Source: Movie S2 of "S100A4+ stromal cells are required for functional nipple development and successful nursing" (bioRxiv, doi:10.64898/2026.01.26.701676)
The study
The authors use S100a4-Cre;DTA mice, in which Cre switches on diphtheria toxin fragment A in cells that express S100A4, with the aim of killing those cells. They examine the nipple and mammary gland, including during lactation. DTA mice without Cre are the controls.

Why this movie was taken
It is the S100a4-Cre;DTA half of an ex vivo oxytocin assay; another movie shows the DTA control. A piece of thoracic mammary gland (about 5 × 5 mm) from a mother on lactation day 1, containing milk-producing alveoli, lies in 200 µl PBS. After about 10 frames, 200 µl of 150 nM oxytocin is pipetted on (final 75 nM) without stopping imaging. One confocal plane, 561 nm laser, 25× objective, shown in grey. The fluorophore is not stated for this assay; it is probably membrane Tomato, carried by a parental strain. One frame every 1.88 s, 298 frames (about 9 min). Single panel; no clock or scale bar.

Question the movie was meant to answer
Does the tissue change after oxytocin is added, and if so when, where and how?

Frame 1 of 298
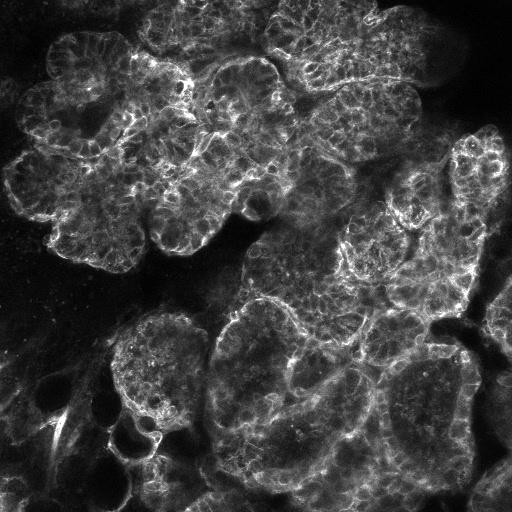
This is a lactating mammary gland at rest, before oxytocin, with its alveoli still relaxed as far as one frame can tell. Each alveolus is a sac of milk-secreting luminal cells around a lumen, wrapped by a basket of contractile myoepithelial cells. In lactating glands, suckling releases oxytocin from the pituitary; its receptor on myoepithelial cells raises calcium, actomyosin shortens the basket, and milk is squeezed into the ducts. Here the hormone will be pipetted directly on, bypassing nerve and blood supply, so the assay asks whether the alveoli of S100a4-Cre;DTA mothers can still contract.

The probable membrane Tomato outlines the cells. Several large alveoli at the lower centre have a thin epithelial wall around a broad, dim lumen, as expected if they hold milk, while many in the upper lobule are cut through their walls and appear as a cobblestone of cell outlines. Rounded, unlabelled spaces beside a fibrous strand are probably adipocytes, the fat remaining between lobules. The alveolar margins are bright and mostly smooth, but myoepithelial cells cannot be told apart from luminal basal membranes with this label, so their presence is not yet shown. The epithelium looks intact, with no obvious widespread cell loss in this plane.

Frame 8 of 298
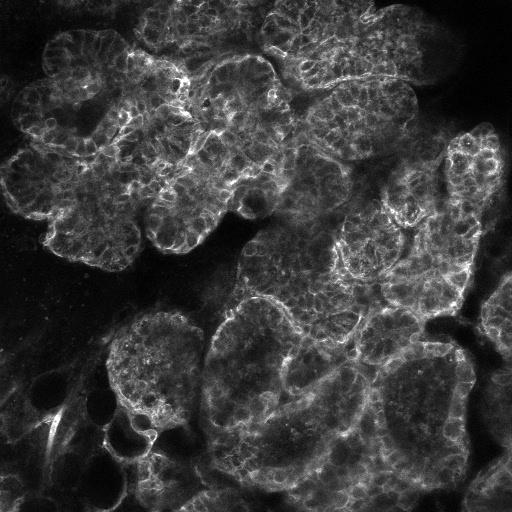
The alveoli stay relaxed through these 13 s, still before the expected oxytocin addition, so this is the resting baseline. The whole piece slides slightly in one direction, with alveoli, adipocytes and the fibrous strand moving together and keeping their spacing. That is passive drift of loose tissue in PBS. A contracting myoepithelial basket would instead pull an alveolus's walls toward its own lumen, and neighbouring alveoli would move in different directions. The drift nearly doubles in speed for about two frames, at 7-8, equally in every part of the tissue. That could be the first disturbance from the pipette, slightly ahead of its nominal time, but it is no contraction. The large alveoli keep their broad lumens and thin walls, and their margins show no new puckering.

No spontaneous contraction is therefore visible in this plane, although 13 s is too short to rule out occasional ones. Small changes in cell outlines, such as around the little dark gaps in the upper lobule, fit a slight shift in focal depth. Any oxytocin response will have to show as narrowing or distortion of individual alveoli, beyond this shared movement.

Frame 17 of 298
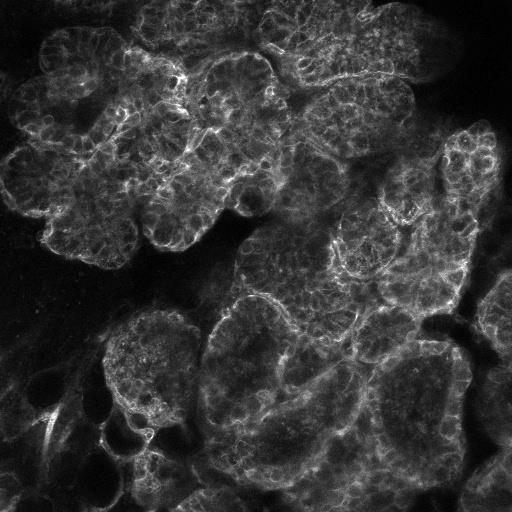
The alveoli still hold their resting shape across these 17 s, although the interval spans the nominal oxytocin addition at around frame 10. The large alveoli keep the same broad lumens and thin walls, and the neighbouring solid-looking ones keep their smooth margins. All of them, with the adipocytes and fibrous strand, slide a little further in nearly the same direction and progressively more slowly, so the passive drift noted earlier is settling. A slit-like gap at the edge of the right-hand lobule becomes clearer, but the alveolus around it does not narrow, so a slight change in focal depth is the likelier explanation.

No distinct jolt marks the pipetting within this interval. If the whole-tissue surge at frames 7-8 was the pipette, the hormone arrived a few seconds early, so the true time of addition is uncertain. Only about 13-19 s have passed since then, and the peptide must mix into the PBS and diffuse between the alveoli before myoepithelial receptors can raise calcium and drive shortening. This silence therefore probably reflects delivery time and cannot yet be read as a failure of the myoepithelium.

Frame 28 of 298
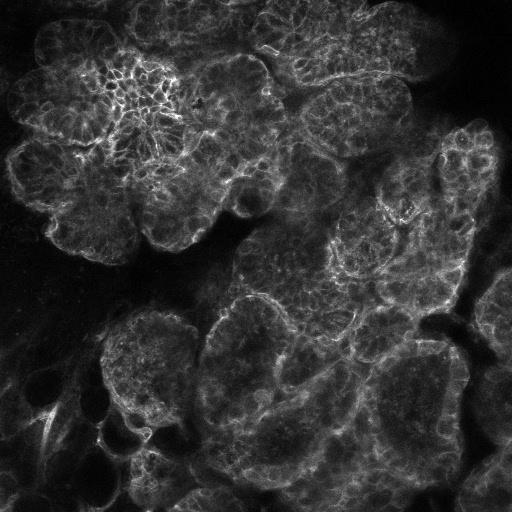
The first contraction-like response appears, confined to the upper-left lobule. It begins around frame 26 and is obvious by frame 28, about 30 s after the nominal oxytocin addition. Within about 4 s the outer left and lower alveoli pull in toward the lobule's centre, against the slow drift, while those on top shift outward. One alveolus loses its dark lumen, and radially arranged epithelial cells now fill its place. Such neighbour-specific movement fits myoepithelial baskets shortening after the oxytocin receptor raises calcium, which would suggest that some contractile cells survive in this S100a4-Cre;DTA gland.

The lobule probably also twisted or lifted: the sharp mosaic of cell outlines at its centre is more likely a new cell layer entering the plane than extra Tomato, so true lumen closure is unproven. The large milk-filled alveoli still only drift, keeping their broad lumens. Uneven hormone arrival or patchy myoepithelial competence could explain that difference.

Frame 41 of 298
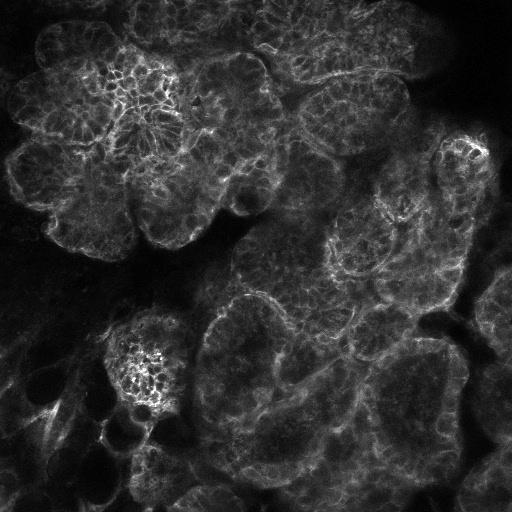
Contraction now spreads to separate alveoli one at a time. The upper-left lobule slowly gives back part of its inward shift, with no reopened lumen and a dimmer cell mosaic, so its quick squeeze is followed by a much slower easing. At frames 38-39, nearly a minute after the nominal oxytocin addition, the small alveolus at the tip of the right lobule pulls its outer cap inward and its cells crowd together. Between frames 39 and 41, within about 4 s, the round alveolus beside the adipocytes abruptly narrows, widening the gap to its large neighbour.

The adjoining adipocytes and fibrous strand shift toward this round alveolus, so it is probably exerting real force, as a shortening myoepithelial basket would. Its sudden bright cobblestone probably combines cell crowding with a deeper layer entering the plane.

The long quiet period before each abrupt response suggests local hormone arrival or calcium thresholds rather than slow contraction. The large milk-filled alveoli keep their broad lumens; whether they are late or unable to respond remains open.

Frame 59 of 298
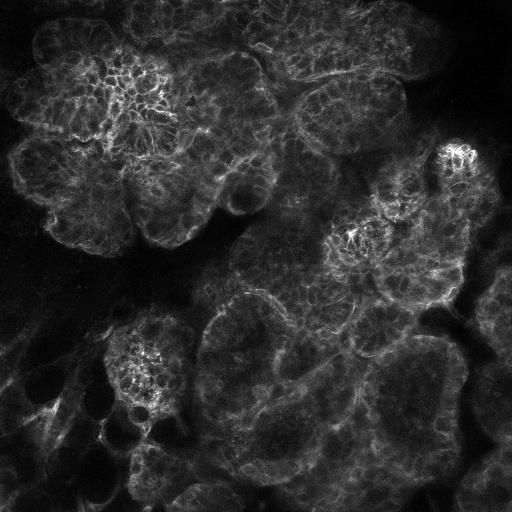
The contraction now takes in most of the right lobule, about 80-85 s after the nominal oxytocin addition. Its tip alveolus partly eases after frame 41, then contracts again at frames 53-55, shrinking within about 4 s into a compact cap of crowded cells. At the same moment the round alveolus on the lobule's inner side loses its smooth outline and the lower one's outer wall buckles inward. Such near-synchrony suggests that oxytocin reached a shared threshold in these baskets, or that one strong pull dragged its neighbours.

The star-shaped bright spot in the round alveolus is probably membranes converging as the tissue folds, but a stellate myoepithelial cell or a shifted focal plane is possible.

The upper-left lobule's outer alveoli jump inward again at frames 44-45, about 30 s after their first squeeze, ease, and start a third jump at 59. That fits a repeated contraction rather than one sustained squeeze. The alveolus beside the adipocytes is narrowest at about frame 45, then slowly widens as its cobblestone fades. The large milk-filled alveoli still keep their broad lumens, making uneven responsiveness more plausible, though not yet proven.

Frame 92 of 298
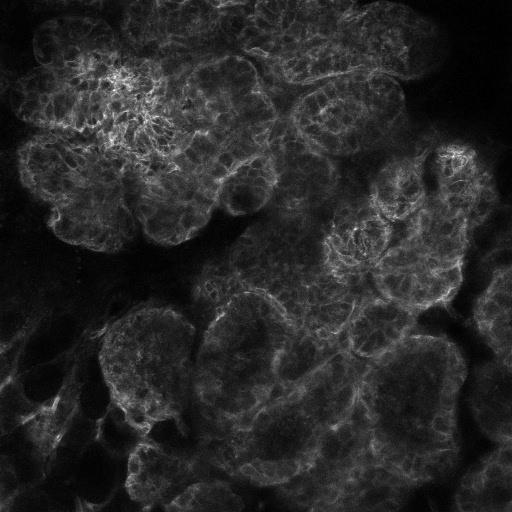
The alveoli now cycle between contraction and relaxation, although oxytocin should still be in the bath. The upper-left lobule's outer alveoli jump inward near frames 60, 80 and 90, each time within a few seconds, and drift back out more slowly, while the radial cells at the lobule's centre rearrange. This strengthens the earlier repeated-contraction reading. In other lactating mouse glands, oxytocin triggers repeated calcium rises in myoepithelial cells, which is probably the driver here.

The alveolus beside the adipocytes gradually rounds out and partly closes the gap to its large neighbour, as expected if its basket lets go and milk flows back, though it may also have shifted in depth. The right lobule's inner alveolus and tip contract together near frames 67 and 83. The star-shaped spot sharpens with the squeezes, so it is either a fold that forms each time or a fixed structure carried into the plane.

At frames 70-72 a separate group answers for the first time: the small round alveolus on the upper-left lobule's inner edge crumples around its dark lumen, and the oval alveolus between the lobules gains a brighter ring of cells. The lumen is rounding up again by 82-90. The oval alveolus does not clearly shrink, so it may only be tugged. The large milk-filled alveoli keep their broad lumens about 2.5 min after nominal addition, making slow hormone delivery a weaker explanation.

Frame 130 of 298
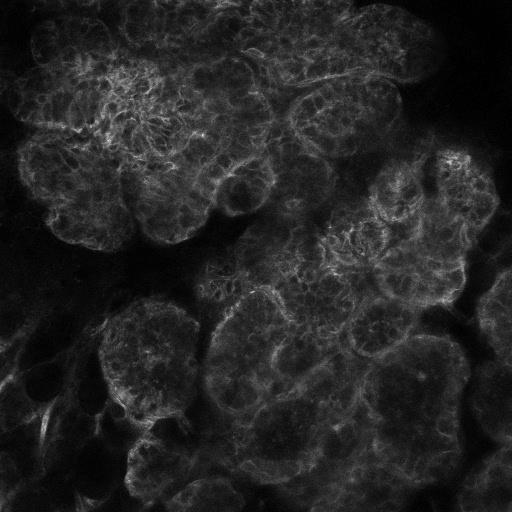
The alveoli go through full contraction-relaxation cycles, and for the first time a large milk-filled alveolus appears to respond. The small round alveolus on the upper-left lobule's inner edge still has its dark lumen at frame 106. From 107 to 109 its walls crumple and the lumen is partly obscured, together with the oval alveolus beside it; it is reopening at 117 and is round again by 124. This return within about 25-30 s supports brief, repeated myoepithelial contractions, though tissue moving through the plane may exaggerate the closure. The same lobule's outer alveoli keep a different beat, jumping inward near 102, 116 and 129, and the right lobule's inner alveolus contracts near 96, 107, 118 and 126. One lobule therefore holds more than one rhythm.

Around frames 119-122 a cobblestone of cells sharpens between the large alveoli and the right lobule. Then, between 122 and 126, about 3.5 min after nominal addition, the large alveolus next to the one beside the adipocytes narrows: its outer wall moves inward and a compact lower end appears. That probably combines late contraction with a depth shift, so at least one large alveolus can respond. The large lower-right alveolus jumps at the same instant, its contents changing in one step at 125, but its lumen does not narrow, so it was probably dragged to a new depth. The alveolus beside the adipocytes keeps rounding out, and at 114-116 the fibrous strand beside it abruptly changes its appearance, probably springing back as the pull on it fades.

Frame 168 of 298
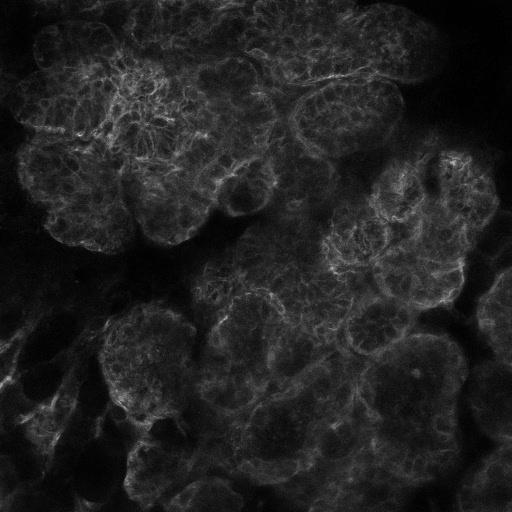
The alveolus beside the adipocytes contracts a second time, then relaxes. Between frames 134 and 138, about 4 min after nominal addition, it shrinks away from its large neighbour by roughly a tenth of its sectional area and its surface becomes a sharp cobblestone of crowded cells. It holds until about 145, then swells again, the cobblestone fades, and by 168 it is almost back to its earlier size. Contraction takes about 8 s and recovery about 45 s. That fits active myoepithelial shortening followed by slower, passive refilling and elastic recoil, and shows that its basket can be recruited again. A deeper layer rising into the plane probably adds to the cobblestone. The small round hole at its lower pole, clear at 137-143, could be an adipocyte or an outlet.

The adjacent strand and adipocytes are displaced and do not fully return, so the stroma has probably settled at a new depth. The large neighbour's side wall blurs and shifts back outward as this happens, so it is either relaxing or being tugged. The upper lobules keep their faster beats with small movements: the upper-left lobule's outer alveoli jump inward near 143 and 159, and the right lobule's inner alveolus contracts near 140 and 161. The large lower-right alveolus still keeps its lumen.

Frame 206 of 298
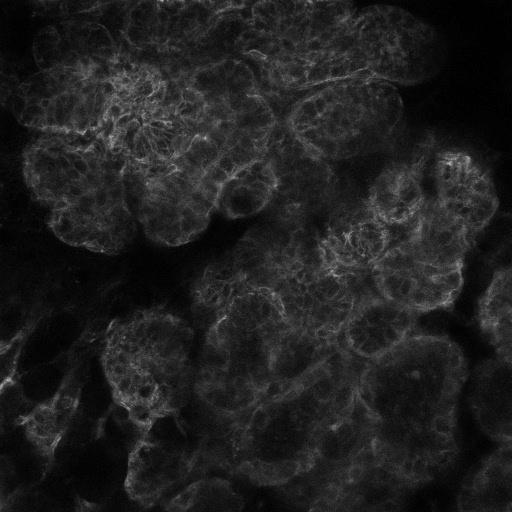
Several groups of alveoli contract within seconds of one another, so oxytocin is still driving repeated contractions more than 5 min after nominal addition. The faster alveoli never stop: the upper-left lobule's outer alveoli jump inward near frames 172, 189 and 204, and the right lobule's inner alveolus contracts near 177 and 202. From 183 to 187 the slower group joins in. The small round alveolus on the upper-left lobule's inner edge crumples, as at frame 109, while the oval alveolus shows its bright ring; the small lumen is open again by 190-193.

The alveolus beside the adipocytes starts its third visible contraction at 186-187, falls quickly until about 190 and is smallest around 193, with crowded cells across its surface. It is widening by 200 but has not fully recovered at 206. A cobblestone of cells between the large alveoli and the right lobule also jumps at 187-188.

This cluster of events could be coincidence or one group tugging its neighbours, because the intervals before and after differ between groups. Each basket therefore probably follows its own calcium cycle, with some coupling between neighbours. The lower-pole hole reappears with this contraction, so it is probably a fixed structure carried into the plane. The large lower-right alveolus still keeps its broad lumen.

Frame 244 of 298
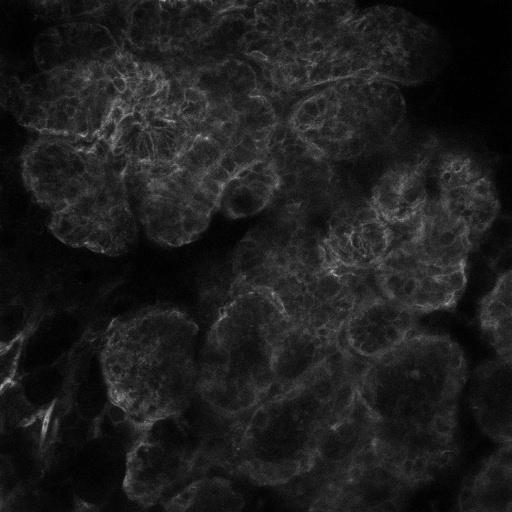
The small round alveolus on the upper-left lobule's inner edge fires again and then lets go, so myoepithelial cells still cycle about 7 min after nominal oxytocin addition. It is round through frame 220. At 221-223 its lumen shrinks but stays partly visible, the alveolus beside it is drawn inward, and the oval alveolus between the lobules changes in step, either contracting or being tugged. The small lumen is reopening by 231 and round by 238. This comes about 65 s after the same group's squeeze near frame 186.

The lobule's outer alveoli keep their own faster rhythm, jumping inward near 216 and 236. The right lobule's inner alveolus contracts near 215, 224 and 244, and its tip tends to be pulled in with it; by 244 the cap is lower and dimmer, which probably means it is drawn in and partly out of the plane. So baskets within one lobule can beat together while another group of alveoli differs.

The alveolus beside the adipocytes rounds out by 212-219, losing its crowded cells and lower-pole hole, and stays relaxed throughout, supporting separate timing. At 243-244 the stroma beside it abruptly shows a different layer, probably springing back as the pull on it fades. The large lower-right alveolus keeps its broad lumen.

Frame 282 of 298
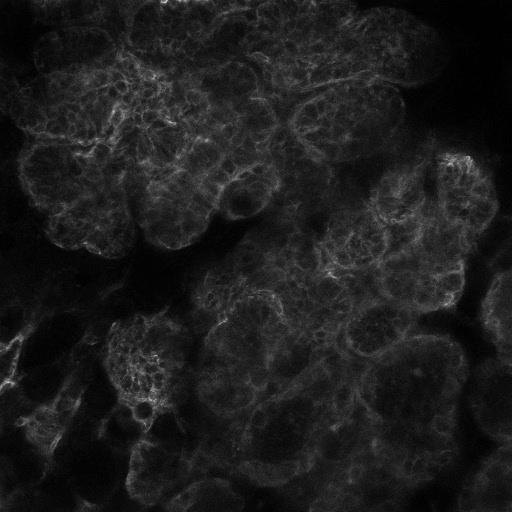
The alveolus beside the adipocytes contracts for a fourth visible time, more than 8 min after nominal oxytocin addition, so its myoepithelial cells still respond without obvious loss of strength. It stays rounded through frame 272. Between 274 and 278 it pulls away from its large neighbour, within about 8 s, and at 282 it is still small, with crowded cells across its surface and the lower-pole hole back. The stroma beside it also changes layer, so depth shift again exaggerates the cobblestone.

Its contractions are roughly 100-180 s apart. The right lobule's inner alveolus contracts more often, clearly near 269-270 and probably near 250, and its tip looks drawn down and dim at 260 and 269 but raised and bright at 257 and 276. The upper-left lobule's outer alveoli jump inward near 250 and 269. That difference favours local calcium cycles over a shared clock.

The large neighbour narrows a second time at 247-250: its wall pulls inward, its outline sharpens and the gap widens, nearly 4 min after its first contraction. The wall is easing back by 258-270. The large lower-right alveolus jumps with it in one step but does not narrow, so it is probably being dragged. The upper-left lobule's small alveolus narrows only briefly around 254-257. Responsiveness therefore remains uneven.

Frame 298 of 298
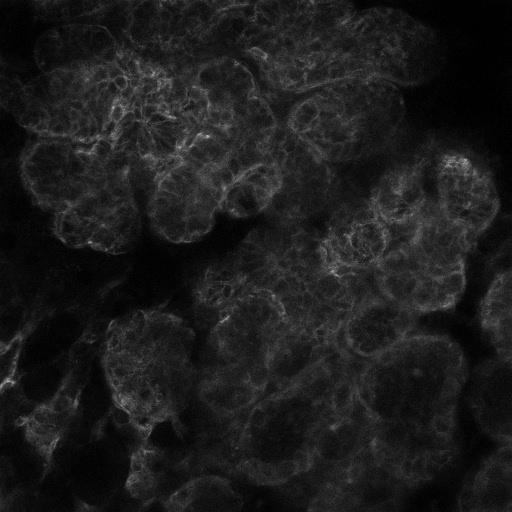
A new alveolus is recruited as the movie ends: the small alveolus just beyond the lower-pole hole, which kept its broad profile until frame 288, collapses to a narrow knot of bright cells by 291, within about 6 s. Myoepithelial cells are thus still cycling, and a first visible contraction is still possible, about 9 min after nominal oxytocin addition, though this alveolus may also have left the plane.

The alveolus beside the adipocytes stays contracted to about frame 284, then widens: its crowded cells spread by 290, its lower-pole hole is nearly lost by 294, and the gap to its large neighbour narrows by 298. This recovery takes at least 25 s and is still incomplete, so it is not clearly faster than before.

The upper-left lobule's outer alveoli jump inward at 287-288. Its small inner-edge alveolus crumples separately at 291-293, with the oval alveolus showing its bright ring, and has reopened little by 298. That group's last four squeezes, near 186, 221, 254 and 292, fall about 60-70 s apart, suggesting a regular local calcium rhythm distinct from the outer alveoli's. The right lobule's inner alveolus contracts near 288 and again near 294.

The large lower-right alveolus never visibly narrows. This gland thus retains oxytocin-driven contractility, though unevenly; whether it is weakened cannot be judged from this gland alone, and milk expulsion was not measured.

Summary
In the lactating gland, myoepithelial baskets surround milk-filled alveoli. Oxytocin raises their calcium, and the shortening baskets squeeze milk into the ducts. In this S100a4-Cre;DTA tissue the alveoli only drifted passively through frame 26. From frames 26-28, about 30 s after the nominal addition at frame 10, the upper-left lobule pulled inward. The right lobule's tip and the alveolus beside the adipocytes followed at frames 38-41 (about 55-60 s), and much of the right lobule at frames 53-55 (80-85 s). A large alveolus probably joined at frames 122-126 (about 3.5 min) and narrowed again at 247-250. One small alveolus first collapsed at 288-291.

Contractions were fast, from about 4 to 8 s, and relaxation was slower. They repeated until the end, each group on its own timing. The upper-left lobule's outer alveoli jumped inward about every 30 s; the small alveolus on its inner edge squeezed near frames 70, 108, 186, 221, 254 and 292; the adipocyte-side alveolus near 41, 136, 188 and 276. These cycles suggest local calcium oscillations in functional myoepithelial cells, although calcium was not imaged. The large lower-right alveolus never visibly narrowed.

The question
The tissue does change after oxytocin, and the movie shows this clearly. Frames 1-26 are quiet. Frames 26-28 show the onset, 38-55 the spread between alveoli, and 44-298 the repeated cycles; 106-124 and 134-168 show reversible contraction best. The response is local and uneven.

In the companion DTA control movie, alveoli also contract one by one and repeatedly, and several broad lumens on one side never close. Staggered, incomplete recruitment is therefore not peculiar to this gland.

The movie only partly answers how strong the response is or what causes it. The addition time is nominal (a whole-tissue surge at frames 7-8 may be the pipetting), the baseline is short, and depth shifts and fading signal blur shape changes. Without a PBS-only addition, oxytocin dependence is inferred. The control's lumens close more obviously, but its section differs and its first eight frames nearly match its last, so speed and strength cannot be compared. Neither milk flow nor loss of S100A4-expressing cells was measured.

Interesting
1. Neighbouring alveoli keep different rhythms. The upper-left lobule's outer alveoli contract about every 28 s early and 31 s late, a nearly steady beat. The right lobule's inner alveolus lengthens from about 23 s (frames 54-140) to a more irregular 36 s or so. The small inner-edge alveolus repeats at 60-70 s with one long gap, and the adipocyte-side one at 100-180 s. Receptor density, calcium-store refilling or filling by milk could set the period. Separate rhythms are fairly certain; slowing is of low to moderate confidence, because weak events may be missed. Test with myoepithelial GCaMP, volumetric imaging and several oxytocin doses.

2. The large lower-right alveolus stays broad while neighbours contract, and only jumps in single steps when the large alveolus near it narrows (frames 125 and 249). It could be overstretched, have a blocked outlet, or lack competent myoepithelial cells. Its lack of narrowing in this plane is fairly certain; the cause is unknown, and similar broad lumens in the control argue against blaming S100A4-cell loss. Test by staining the same alveolus for smooth muscle actin, K14 and oxytocin receptor in both genotypes.

3. The outer upper-left alveolus loses its dark lumen by frame 28 and does not visibly regain it, unlike the small inner-edge alveolus, which reopens. Milk may have left irreversibly, or the lobule may have rotated. Confidence is low. Test with z-stacks and a fluorescent milk-lipid dye.

